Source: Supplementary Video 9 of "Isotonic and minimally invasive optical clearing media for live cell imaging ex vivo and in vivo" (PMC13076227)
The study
The authors develop SeeDB-Live, an isotonic medium containing bovine serum albumin, intended to reduce light scattering by bringing the refractive index of the extracellular fluid closer to that of the cytosol. They test it on cultured cells, organoids, acute brain slices and the mouse brain in vivo.

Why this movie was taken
It is part of the tests of neuronal activity in brain slices. An acute olfactory bulb slice (300 µm thick) from a P11 Thy1-GCaMP6f mouse was imaged by two-photon microscopy at 100 µm depth. Mitral/tufted cells express the calcium indicator GCaMP6f (grey, brighter when calcium rises). No stimulus is applied. Three panels, left to right: ACSF (1st), the normal saline before clearing; SeeDB-Live, during clearing; ACSF (2nd), after return to saline. By the methods, SeeDB-Live is perfused for 1 h and washed out for more than 1.5 h. The printed clock runs from 0.0 to 196.9 s, about 1.1 s per frame. No scale bar; individual cells and layers are not labelled.

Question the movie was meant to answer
What spontaneous calcium activity do mitral cells show in each of the three conditions, and does it differ between them?

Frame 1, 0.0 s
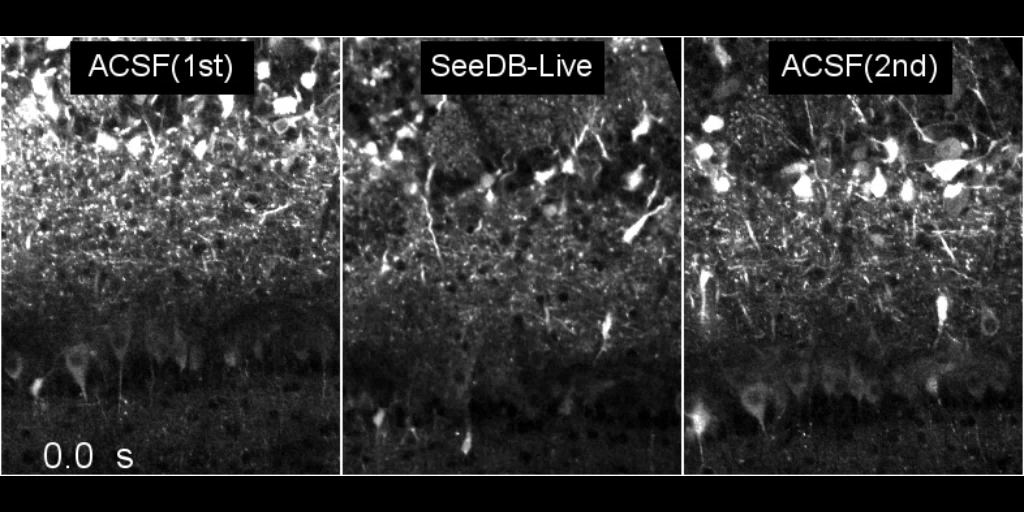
This slice holds the olfactory bulb's output circuit. Layers aren't labelled, but the anatomy suggests rounded glomerular neuropil at the top (clearest in SeeDB-Live and the second ACSF), then the external plexiform layer with its speckle of dendrites, then a row of mitral cell bodies above the granule cell layer. Mitral and tufted cells normally receive olfactory nerve input through an apical tuft in a glomerulus, while their lateral dendrites exchange glutamate and GABA with granule cells. With the nose gone, any activity must arise within the slice; in other work, mitral cells with tufts in one glomerulus fire correlated spikes (reviewed in PMC3459005), probably through dendritic glutamate and gap junctions. GCaMP6f reports the calcium that enters during such firing, so bursts should appear as transient brightening. The test is whether this activity survives SeeDB-Live and its washout.

At this instant most mitral cells are dim, consistent with low calcium, whereas many probable tufted cells near the glomeruli are very bright. One frame cannot separate firing from strong expression, display saturation or calcium overload in cut, injured cells. The same field is shown in all three panels, slightly shifted: a large mitral soma with a tapering axon beside a small bright cell recurs in both ACSF panels. SeeDB-Live matches less closely, so its focal plane probably differs somewhat, and baseline brightness alone cannot compare conditions.

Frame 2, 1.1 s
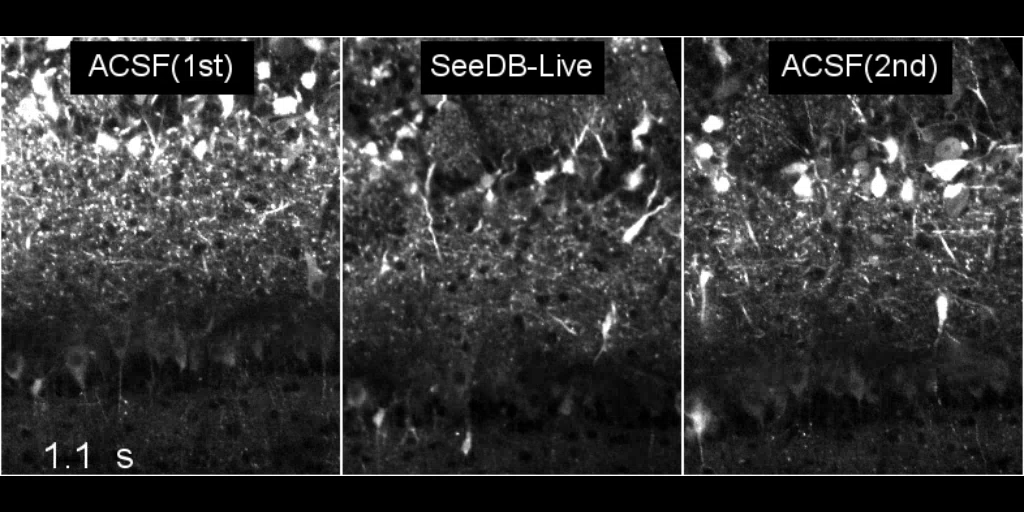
Calcium is already changing within single cells in all three conditions, so the slice is active without stimulation. After washout, a ring-shaped soma deep in the external plexiform layer fades almost to background, and several mitral cells in the row below dim with it, including the large mitral soma. In the first ACSF, the large mitral soma and some of its neighbours also dim, while a soma with its dendrite lights up in the deep external plexiform layer. During SeeDB-Live, a tufted-like cell below the glomerulus and dendrite segments above the mitral row fade together, while a soma at the edge of the mitral row brightens. Nearby processes and the bright somata stay in place, so a focus shift is unlikely.

The fading cells were probably caught at the end of a burst, as channels closed and pumps cleared calcium; GCaMP6f is fast enough to follow this. Some mitral cells I read as resting were therefore above baseline. The brightest somata barely change, which fits calcium overload or display saturation. Neighbours dimming together hints at shared bursts, but one interval cannot show synchrony or compare rates.

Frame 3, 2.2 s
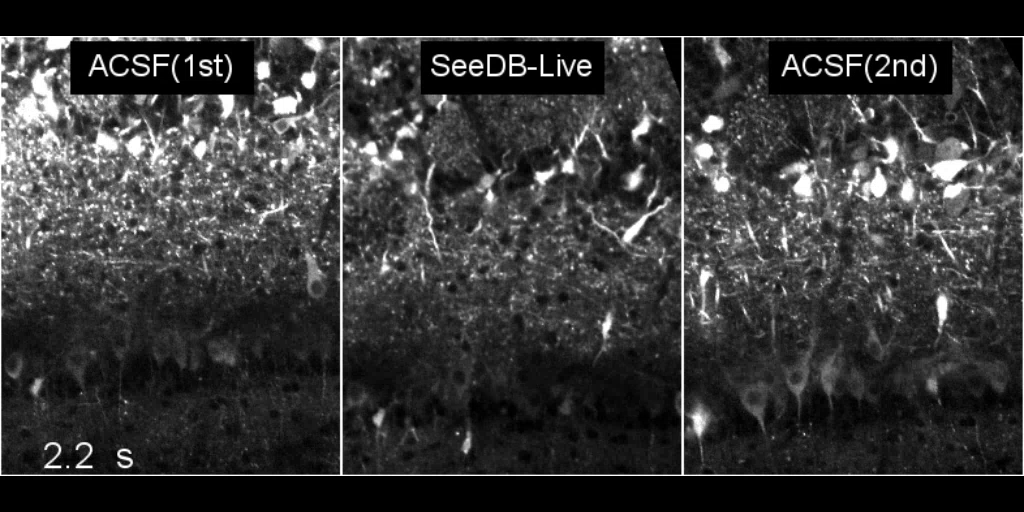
After washout, a group of mitral cells fires together: at least four neighbouring somata rise from near background within one 1.1 s frame, including the large mitral soma that had just faded. Their apical dendrites light up too, as do short dendrite segments across the external plexiform layer. This fits spikes travelling back into the dendrites and opening voltage-gated calcium channels there, calcium that in other work also drives glutamate release onto granule cells. The dark nuclei and quick changes suggest healthy cells, and the thin processes descending from their bases are probably axons. Bright somata nearby hold steady, arguing against a focus shift.

The ring-shaped soma in the deep external plexiform layer, which had also just faded, stays dark through this burst, so not every active cell belongs to the group. The members probably share a glomerulus, though that wiring isn't visible. In the first ACSF, the large mitral soma keeps fading while the external plexiform soma stays active and one mitral soma brightens with it. During SeeDB-Live, a dendrite beside a bright tufted-like cell brightens as the soma at the edge of the mitral row dims, so activity there looks sparser for now.

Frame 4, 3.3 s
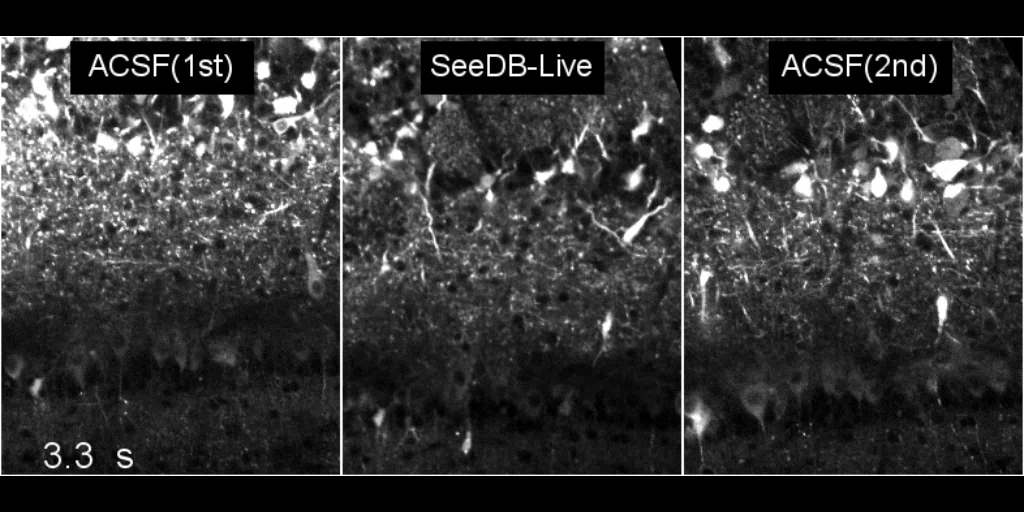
The shared burst after washout is already ending: most of the mitral cells that lit up together fall back toward background within one frame, their apical dendrites fade with them, and many dendrite segments in the external plexiform layer dim. Firing has probably stopped or slowed, letting pumps and exchangers clear calcium. Granule cell inhibition or the cells' own potassium currents could end such a burst, but neither is visible here. The large mitral soma stays clearly brighter than the rest, so it may have fired longer or accumulated more calcium. The bright tufted-like cells hold steady, so a focus change remains unlikely. With 1.1 s sampling, the bursts are too brief for the order in which cells fire to be read.

In the first ACSF, a soma near the glomeruli and its process brighten. The deep external plexiform soma and one mitral soma both stay lit for a second frame, while the large mitral soma remains dark, so different sets of cells are active at different times. During SeeDB-Live little changes, but this interval is too short to indicate suppression.

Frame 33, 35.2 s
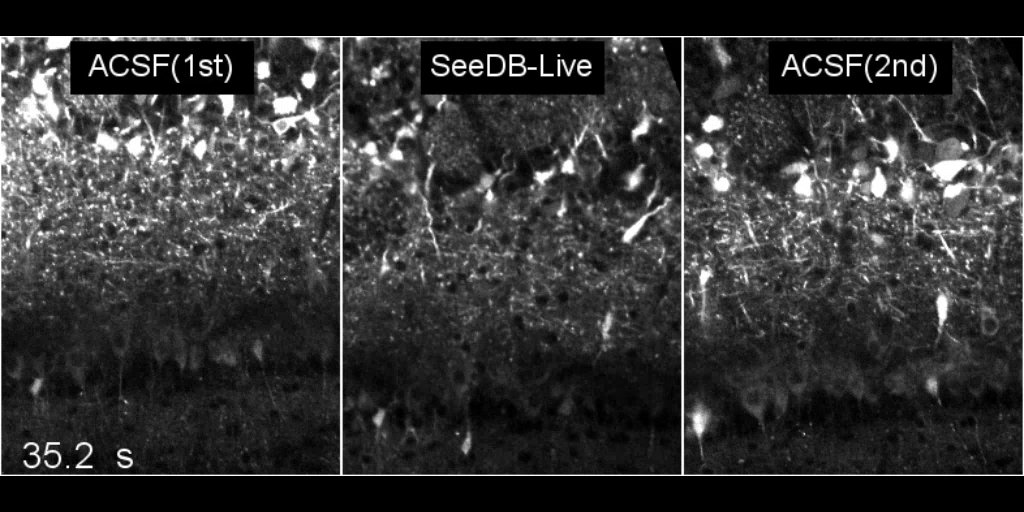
The circuit keeps producing brief calcium transients rather than running down. After washout they recur every few seconds and separate into at least two sets. The ring-shaped soma in the external plexiform layer fires about four seconds before this moment and again one second before, each time with a mitral soma in the row beneath it. In between, about three seconds before this moment, the large mitral soma and its neighbours peak while the ring-shaped soma is dark. The cells therefore don't form one group. Separate glomeruli are a plausible reason, but the apical tufts cannot be traced.

In the first ACSF, a single mitral soma flashes one second before this moment; the deep external plexiform soma is only slightly raised, again with one mitral soma, while the large mitral soma has just faded. During SeeDB-Live, the dendrite beside the bright tufted-like cell has gone dark and the mitral row is quiet now. The medium has not silenced it: at about 12 s a mitral soma, its thick apical dendrite, a ring-shaped soma just above the row and a tufted-like cell below the glomerulus brightened together for about a second. Coordinated firing therefore persists in SeeDB-Live, with quiet gaps of several seconds.

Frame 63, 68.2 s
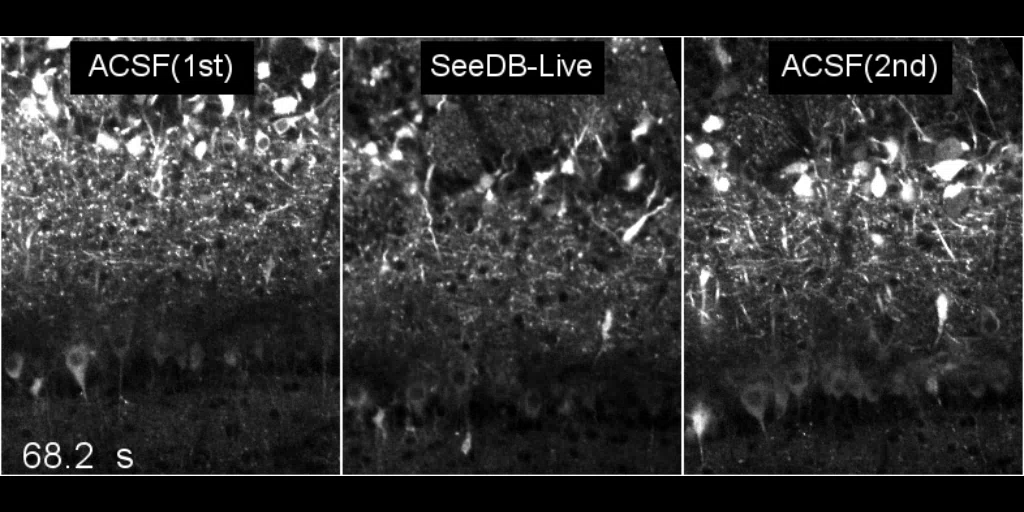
Mitral cells in SeeDB-Live are clearly active. About six seconds before this moment a group transient lights a tufted-like cell below the glomerulus, upright dendrite segments and, more weakly, somata in the mitral row. One ring-shaped mitral soma then stays raised for about five seconds, while a soma at the row's edge and another further along peak one to two seconds before now; all are fading. Firing and calcium entry evidently work in the medium, though cells leave the shared event at different times.

After washout, neighbouring mitral cells and their probable apical dendrites stay raised for about two seconds and then fade. The ring-shaped external plexiform soma peaks as they fade, again with its partner in the row, which supports separate groups. Now the first group's dendrite segments brighten again, with a weaker rise in the somata. Another small external plexiform soma has behaved differently: it brightened gradually from about 30 to 45 s and has stayed high, probably from sustained firing or slow calcium clearance.

In the first ACSF, the large mitral soma is elevated for about five seconds, with upright dendrites and the soma at the row's edge raised for part of that time. A tufted-like soma in the superficial external plexiform layer is also bright. Bursts therefore vary in length between cells.

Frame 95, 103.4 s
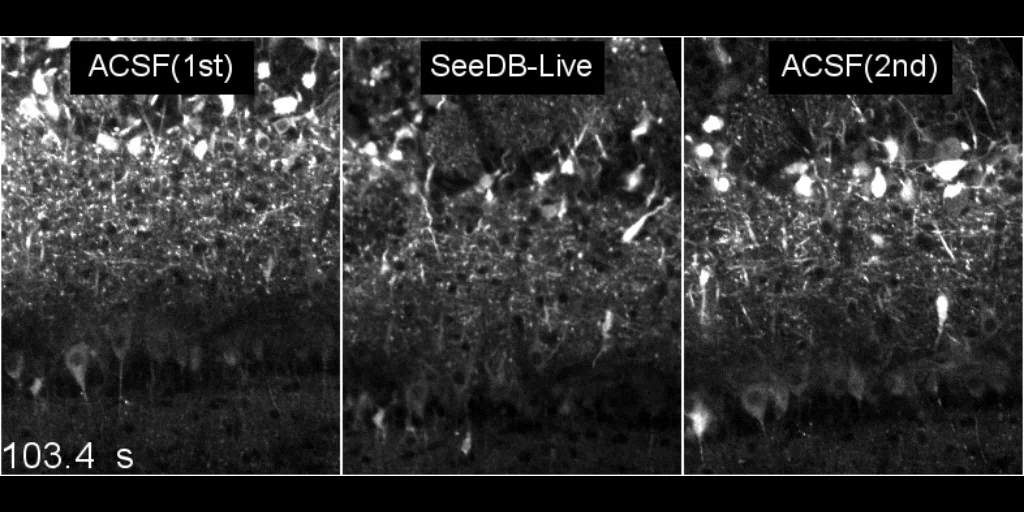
Mitral cells in the first ACSF fire as a group too, so shared bursts were present before SeeDB-Live. About two seconds before this moment, the large mitral soma and at least three neighbours rise within one frame, and upright dendrite segments above them, probably apical dendrites, light up at the same time. Decay differs between cells: some neighbours are nearly dark again by now, while the large soma remains raised, probably from longer firing or slower calcium clearance. Other cells keep separate schedules: the deep external plexiform soma stays dark during this burst, having flared near 81 s with its partner in the mitral row, and the superficial tufted-like soma that was bright at 68.2 s has been quiet since about 80 s.

During SeeDB-Live, one mitral-row soma fades as the first-ACSF burst begins; now several other somata in that row and a tufted-like cell below the glomerulus start to brighten together. After washout, the main mitral group fired repeatedly until about 92 s but has since shown only weak rises, so the bursting comes with lulls. All three conditions therefore support brief, partly shared transients, with no evident block in the medium.

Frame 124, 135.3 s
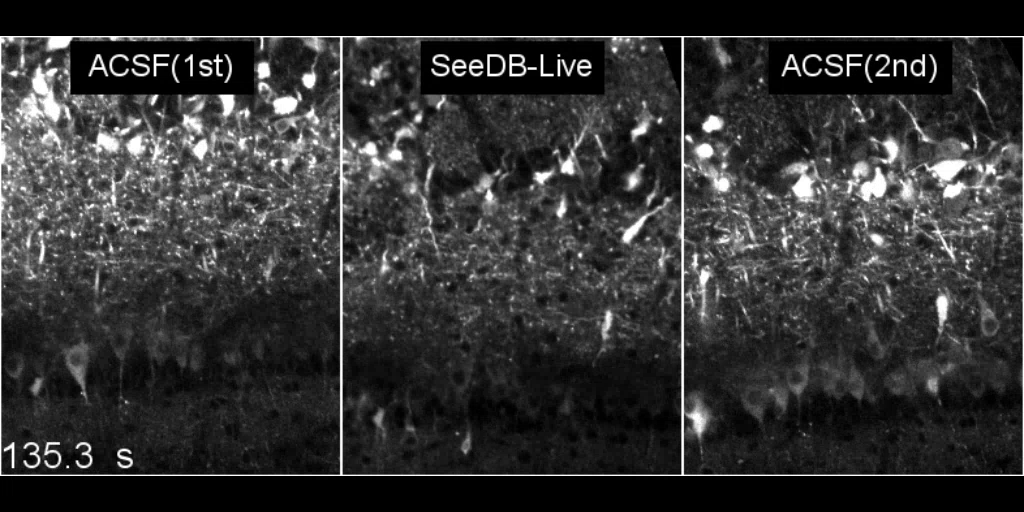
After washout, the main mitral group bursts again one frame before this moment: the large mitral soma and several neighbours rise together with upright dendrite segments, beside a pointed soma that was already bright. By now the large soma has faded while its neighbour stays raised. The ring-shaped external plexiform soma lights at this moment together with its partner in the row. Through this interval those two have kept firing as a pair, with no fixed delay from the main group, so they probably form a separate ensemble rather than late followers.

A probable tufted cell beside a persistently bright one climbs to near saturation over two frames. It has flashed repeatedly in this interval, often with the main group, so a very bright soma can be a responsive cell and injury is not required.

In the first ACSF this is also a group event: upright dendrites light abruptly one frame earlier, several mitral somata rise modestly, and the large one climbs over about two seconds, probably as calcium sums across continued spikes. A cell near the glomeruli fades. During SeeDB-Live the mitral row is mostly dim while a fine lateral dendrite in the external plexiform layer brightens. The row's group transients came at about 105, 117 and 127 s, so this is a pause in a roughly 11 s rhythm.

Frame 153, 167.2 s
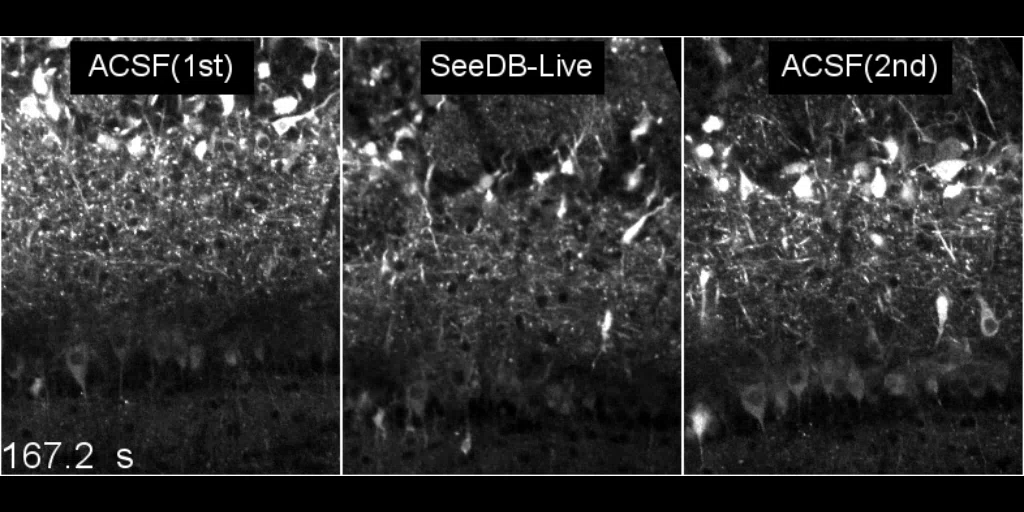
After washout, two ensembles keep bursting at short intervals, so the circuit recovers and refires quickly. About four seconds before this moment the main mitral group, with its apical dendrites and a soma just above the row, gives one of its strongest bursts. One frame later, as that group fades, the ring-shaped external plexiform soma peaks with its partner in the row. That pair then fires again now, about three seconds after its last peak; the large mitral soma and upright dendrites rose a frame earlier and other row cells join now. The pair's timing against the main group varies, which argues for two rhythms rather than a fixed chain of recruitment. The tufted cell that flared at 135.3 s flared with the strong burst and lost most of its signal within one frame, confirming that it is responsive.

A different probable tufted cell after washout switched from dim to bright at about 140 s and has stayed bright since, with its process lit for part of that time. Prolonged depolarisation or calcium overload could explain this.

During SeeDB-Live, several mitral somata and dendrites begin to brighten modestly together now, so near-simultaneous activation persists in the medium. In the first ACSF, the mitral row is mostly dim, while a cell near the glomeruli and its long process stay bright for at least three seconds.

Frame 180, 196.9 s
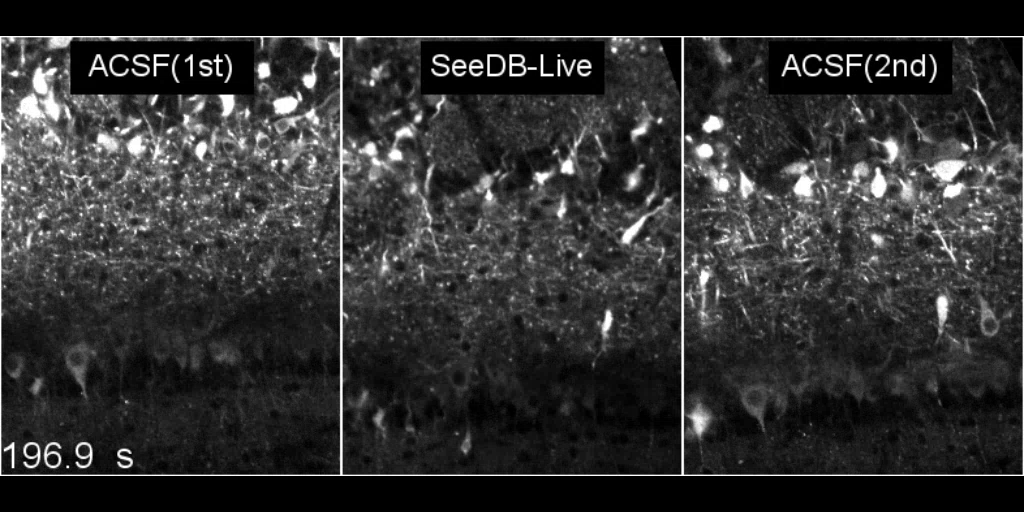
During SeeDB-Live, mitral cells complete a clear group transient: several somata in the row, a ring-shaped soma just above and their dendrites rise about three seconds before this moment and are almost dark two seconds later. A tufted-like cell below the glomerulus rises with them, peaks a frame later and is now nearly back to baseline. As they fade, dendrites beside the elongated bright cell light and dim. That soma looks unchanged: its core is saturated and its unsaturated edge does not rise, so either its response is hidden or small, or the dendrites belong to another cell.

After washout, the large mitral soma flares about two seconds before this moment together with its apical dendrite, traceable into the external plexiform layer, as spike backpropagation would predict. The ring-shaped external plexiform soma and its row partner are lit across the same flare and again now, when the large soma has mostly faded, so the two ensembles can overlap by chance of timing.

In the first ACSF, the large mitral soma and the soma at the row's edge brighten now, while the deep external plexiform soma and its partner peaked a frame earlier; the glomerular-side cell has quietened. Spontaneous transients thus persist in all three conditions, most frequent and briefest after washout.

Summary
In this isolated slice, mitral and tufted cells generate their own activity, probably from intrinsic excitability plus glutamate and gap-junction coupling. GCaMP6f reports the calcium that enters with it. The three panels show largely the same mitral row, slightly shifted, so several cells can be followed across conditions. In the first ACSF, the large mitral soma bursts with neighbours and upright dendrites, as at about 101 and 134 s, while a deep external plexiform soma and one mitral soma fire as a separate pair. In SeeDB-Live, mitral somata, dendrites and a tufted-like cell brighten together about every 10 s, for example near 12, 62, 105 and 194 s. After washout, the main mitral group and the separate pair both burst repeatedly, typically every 3–5 s. Group membership is stable over the recording; what varies is the timing between groups. Two washout cells behave differently: an external plexiform soma brightens gradually by about 45 s and stays high, and a probable tufted cell switches on at about 140 s and stays bright to the end.

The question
Answered for this one slice. Mitral cells show spontaneous, recurring transients, single and grouped, in all three conditions, so SeeDB-Live does not abolish firing, calcium entry or coordination. In 197 s the main mitral group brightens about 17 times in the first ACSF, 19 in SeeDB-Live and 39 after washout. Cells matched by position agree: the large mitral soma gives roughly 18, 21 and 46 transients, and their half-width shortens from about 3.8 to 2.7 to 1.6 s. Rates in SeeDB-Live are thus close to those before it, with somewhat briefer transients; the larger change, to frequent short bursts, appears after washout. The washout half-width is near the 1.1 s sampling limit, so faster bursts may be merged. Matching is less secure in SeeDB-Live, where focus differs, and clearing alters optical brightness, so amplitudes should not be compared. One slice without a time-matched control cannot say whether the medium, its removal or time in the chamber caused the change.

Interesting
First, bursting roughly doubles in rate after washout while each event shortens, so the large mitral soma spends a similar share of time elevated before clearing and after washout. Ageing of the slice, temperature, residual medium or altered inhibition could each do this. Sham solution exchanges in several slices, with patch recordings, would separate them.

Second, the ring-shaped external plexiform soma after washout follows one mitral soma in the row (correlation about 0.9, no lag) but is essentially uncorrelated with the large mitral soma. A similarly placed pair shows the same tight coupling in the first ACSF (about 0.9), so this ensemble probably survived clearing and washout. Shared glomeruli are the likely basis, since in other work mitral cells of one glomerulus fire correlated spikes (PMC3459005), but the tufts cannot be traced here. Dye-tracing, and blocking glutamate receptors or gap junctions, would test this.

Third, the probable tufted cell that stays on after washout shows small flickers at about 108–127 s, then jumps at about 140 s. Its process toward the mitral layer falls back near 157 s while the soma stays bright. The sustained rise is clear; its cause is not. Injury, calcium overload or a depolarised plateau could explain it. Patch recording with a death dye, and longer imaging in all conditions, would separate these.

